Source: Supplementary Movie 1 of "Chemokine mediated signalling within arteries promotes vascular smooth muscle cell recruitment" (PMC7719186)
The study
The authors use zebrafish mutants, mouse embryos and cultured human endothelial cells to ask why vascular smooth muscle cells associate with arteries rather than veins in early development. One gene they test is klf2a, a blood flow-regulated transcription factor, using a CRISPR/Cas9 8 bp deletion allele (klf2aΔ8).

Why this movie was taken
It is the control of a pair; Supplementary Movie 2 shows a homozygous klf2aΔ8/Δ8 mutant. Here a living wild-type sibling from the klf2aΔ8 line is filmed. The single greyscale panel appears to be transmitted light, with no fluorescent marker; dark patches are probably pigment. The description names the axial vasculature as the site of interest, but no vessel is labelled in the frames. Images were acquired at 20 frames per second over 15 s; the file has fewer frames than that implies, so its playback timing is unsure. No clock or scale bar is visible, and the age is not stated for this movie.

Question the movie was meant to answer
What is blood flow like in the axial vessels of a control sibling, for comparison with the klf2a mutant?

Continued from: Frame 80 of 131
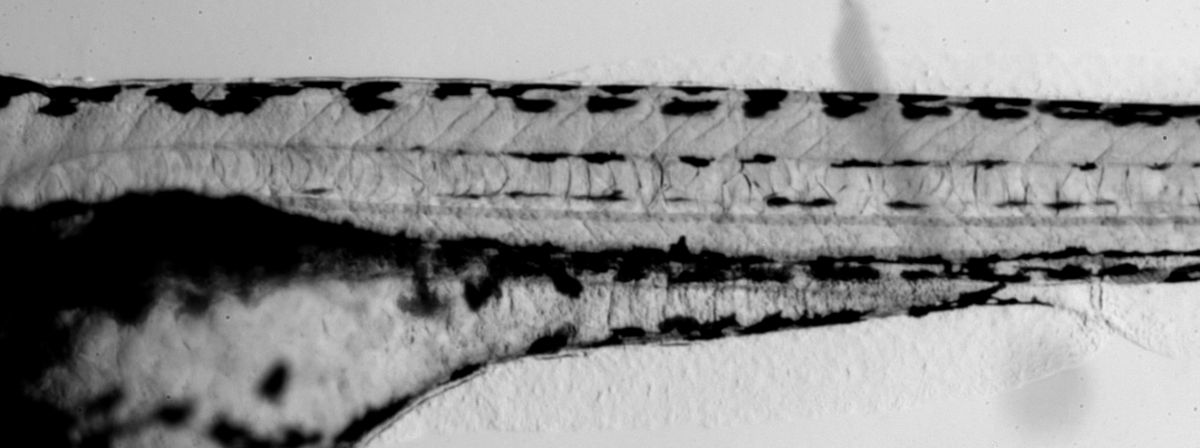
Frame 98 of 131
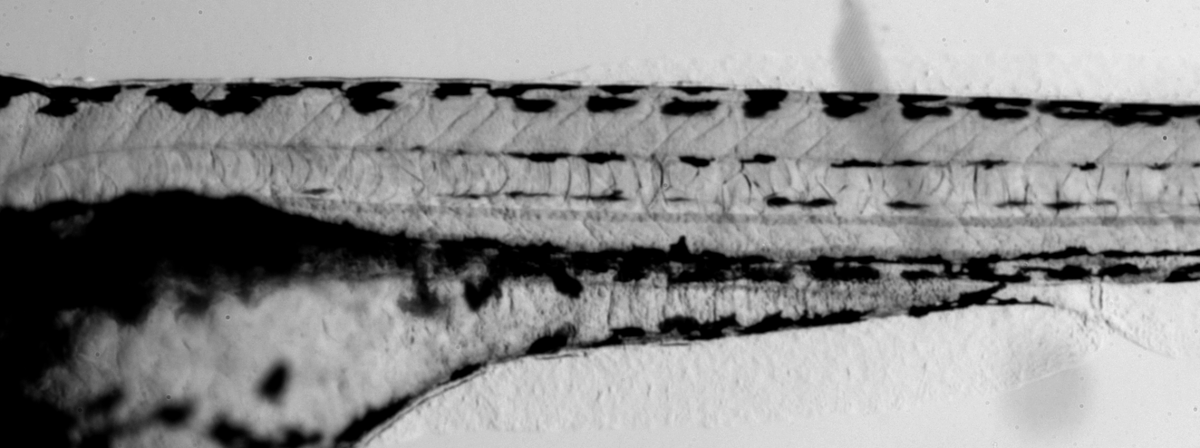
The dorsal aorta keeps carrying red cells tailward without a visible stall, and passes through a slow phase near frame 86. There the cells advance about a third of a body segment per picture above the gut and about a quarter toward the vent; on either side of it they mostly travel too far to match. The previous slow point was at frame 78, so this one fits a beat of about eight frames. At 98 the band above the gut is more finely beaded, but no match in the cells shows that they are slowing, so uneven cell spacing is an equally good reading.

The posterior cardinal vein moves its cells headward in most pictures, by about a quarter to two fifths of a segment. New pictures arrive only about every two frames here, so per frame the venous speed is probably close to that at the start. It shows no slow-and-fast cycle as clear as the aorta's, which suits flow damped by the capillary bed.

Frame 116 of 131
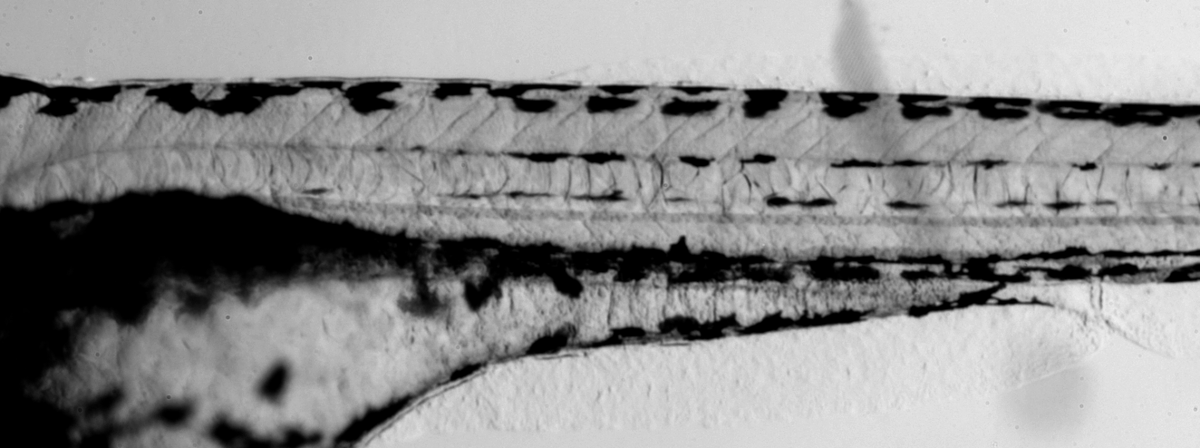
The dorsal aorta goes through another slow phase, near frames 105 to 107, and then carries faster red cells again. The cells advance tailward by just under a third of a body segment per picture at 105 and two fifths at 107; before and after this they mostly travel too far to match. The slowing is clearest above the gut. Past the vent, the band's mottling changes from picture to picture but is no stronger at the slow point than around it, so it does not trace the cycle there.

The earlier slow phase at frame 86 lies about 20 frames back, roughly two and a half beats of eight frames. Held pictures make that count unreliable, so the rate is best taken from the start of the movie.

The posterior cardinal vein keeps flowing headward, by about a fifth to a third of a segment per picture, and is also slowest around 103 to 105. A weak pulse may therefore reach the vein. The aortic band keeps a steady width, with no resolvable wall distension.

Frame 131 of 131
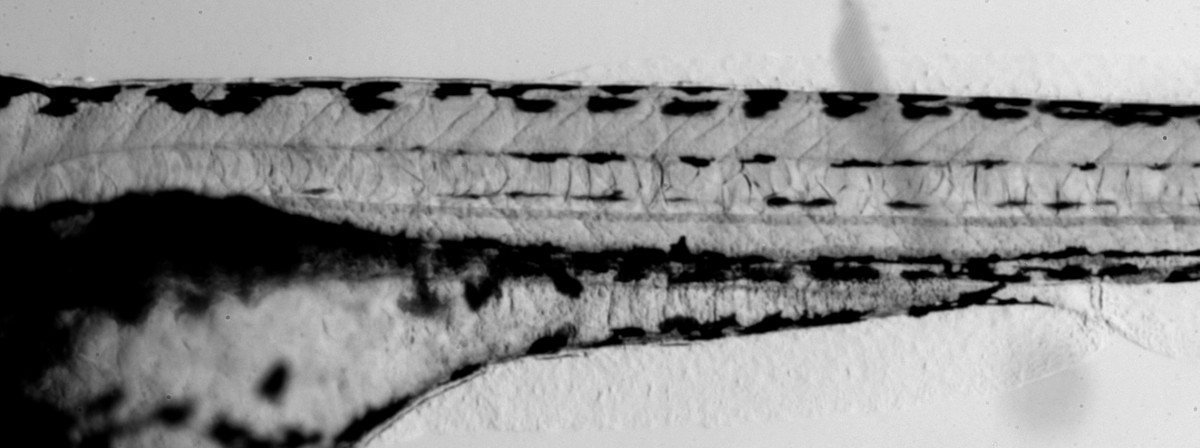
The dorsal aorta keeps its red cells moving tailward to the end of the recording, with no sign of a stall. They advance by about a third of a body segment per picture at frame 121 and two fifths at 126, and mostly travel too far to match in between and afterwards, as expected if slow and fast phases continue. These last slow points are too few and too unevenly sampled to count another heartbeat. Notochord, muscle boundaries and melanophores stay still, which ties the changing texture to the vessel's contents.

The posterior cardinal vein still moves its cells headward, by a fifth to a third of a segment per picture from 121 to 126.

For this wild-type sibling, the movie therefore supports a complete circuit: fast, pulsatile flow out along the aorta, perfused intersegmental vessels, and slower, steadier return in the vein. The mutant comparison would need velocity in real units and vessel diameter, since shear on the endothelium, the input to klf2a, depends on both.

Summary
In this zebrafish larva, red cells run tailward through the dorsal aorta beneath the notochord and return headward through the posterior cardinal vein, the granular strip along the upper edge of the ventral melanophores. Intersegmental vessels climbing between the muscle blocks are perfused too. In frames 1 to 13, several rooted on the aorta carry cells dorsally and some joined to the vein carry them ventrally. Muscle, notochord and melanophores stay still, so the movement belongs to the blood.

The aorta pulses. Its cells advance about a fifth of a body segment per picture at frames 3 to 5, half a segment at 7, then slow from a third at 10 to a tenth at 13 before speeding up at 14. Further slow phases appear at 63 to 65, 78, 86, 105 and 121, with faster flow between. Venous cells move a tenth to a fifth of a segment per picture at first, with much smaller swings. Grain in the aortic band does not reliably follow speed. Many frames repeat a picture, so later timing is insecure. No change in klf2a or smooth muscle could be seen.

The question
The movie answers the question qualitatively. In this control sibling, both axial vessels carry blood without a visible stall, in opposite directions, with faster, pulsatile flow in the aorta and slower, steadier flow in the vein. The first clear beat, from the slow point at frame 5 to that at 13, takes eight frames, about 150 per minute if those frames keep the stated 20 per second. Speed in real units cannot be given without a scale and secure timing. The paired mutant movie shows the same opposed directions and an aorta that also slows and quickens, but one fish of each kind cannot exclude a modest difference. In another klf2a mutant, heart rate and aortic velocity did not differ from wild type at 48 hours (PMC4624238).

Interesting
1. The aorta slows over about four frames (10 to 13) but speeds up within one (14), and again at 58. Rapid ejection followed by slower run-off would give its endothelium an asymmetric shear pulse that the vein barely shares. Confidence is moderate, since the fast phase is read from cells moving too far to match. High-speed imaging of gata1-labelled red cells alongside the heart would test it.

2. Aortic cells advance about a quarter less per picture in the rear half of the trunk than above the gut, at several moments when both can be read (frames 12, 13, 63, 86). Blood leaving through intersegmental and gut branches could explain this, and shear would then fall along the artery. Other work found peak aortic velocity 15 to 20% lower above the cloaca than near the head (PMC1955438). Confidence is moderate. Velocity and diameter measured at fixed positions would test it.

3. Rounded bodies among the ventral melanophores near the vent keep their places while venous blood streams beside them. They could be blood precursors lodged beside the vein, pronephric duct cells or gut tissue. I am fairly sure they are stationary but unsure of their identity. Confocal imaging with endothelial, blood-precursor and kidney reporters would distinguish these.

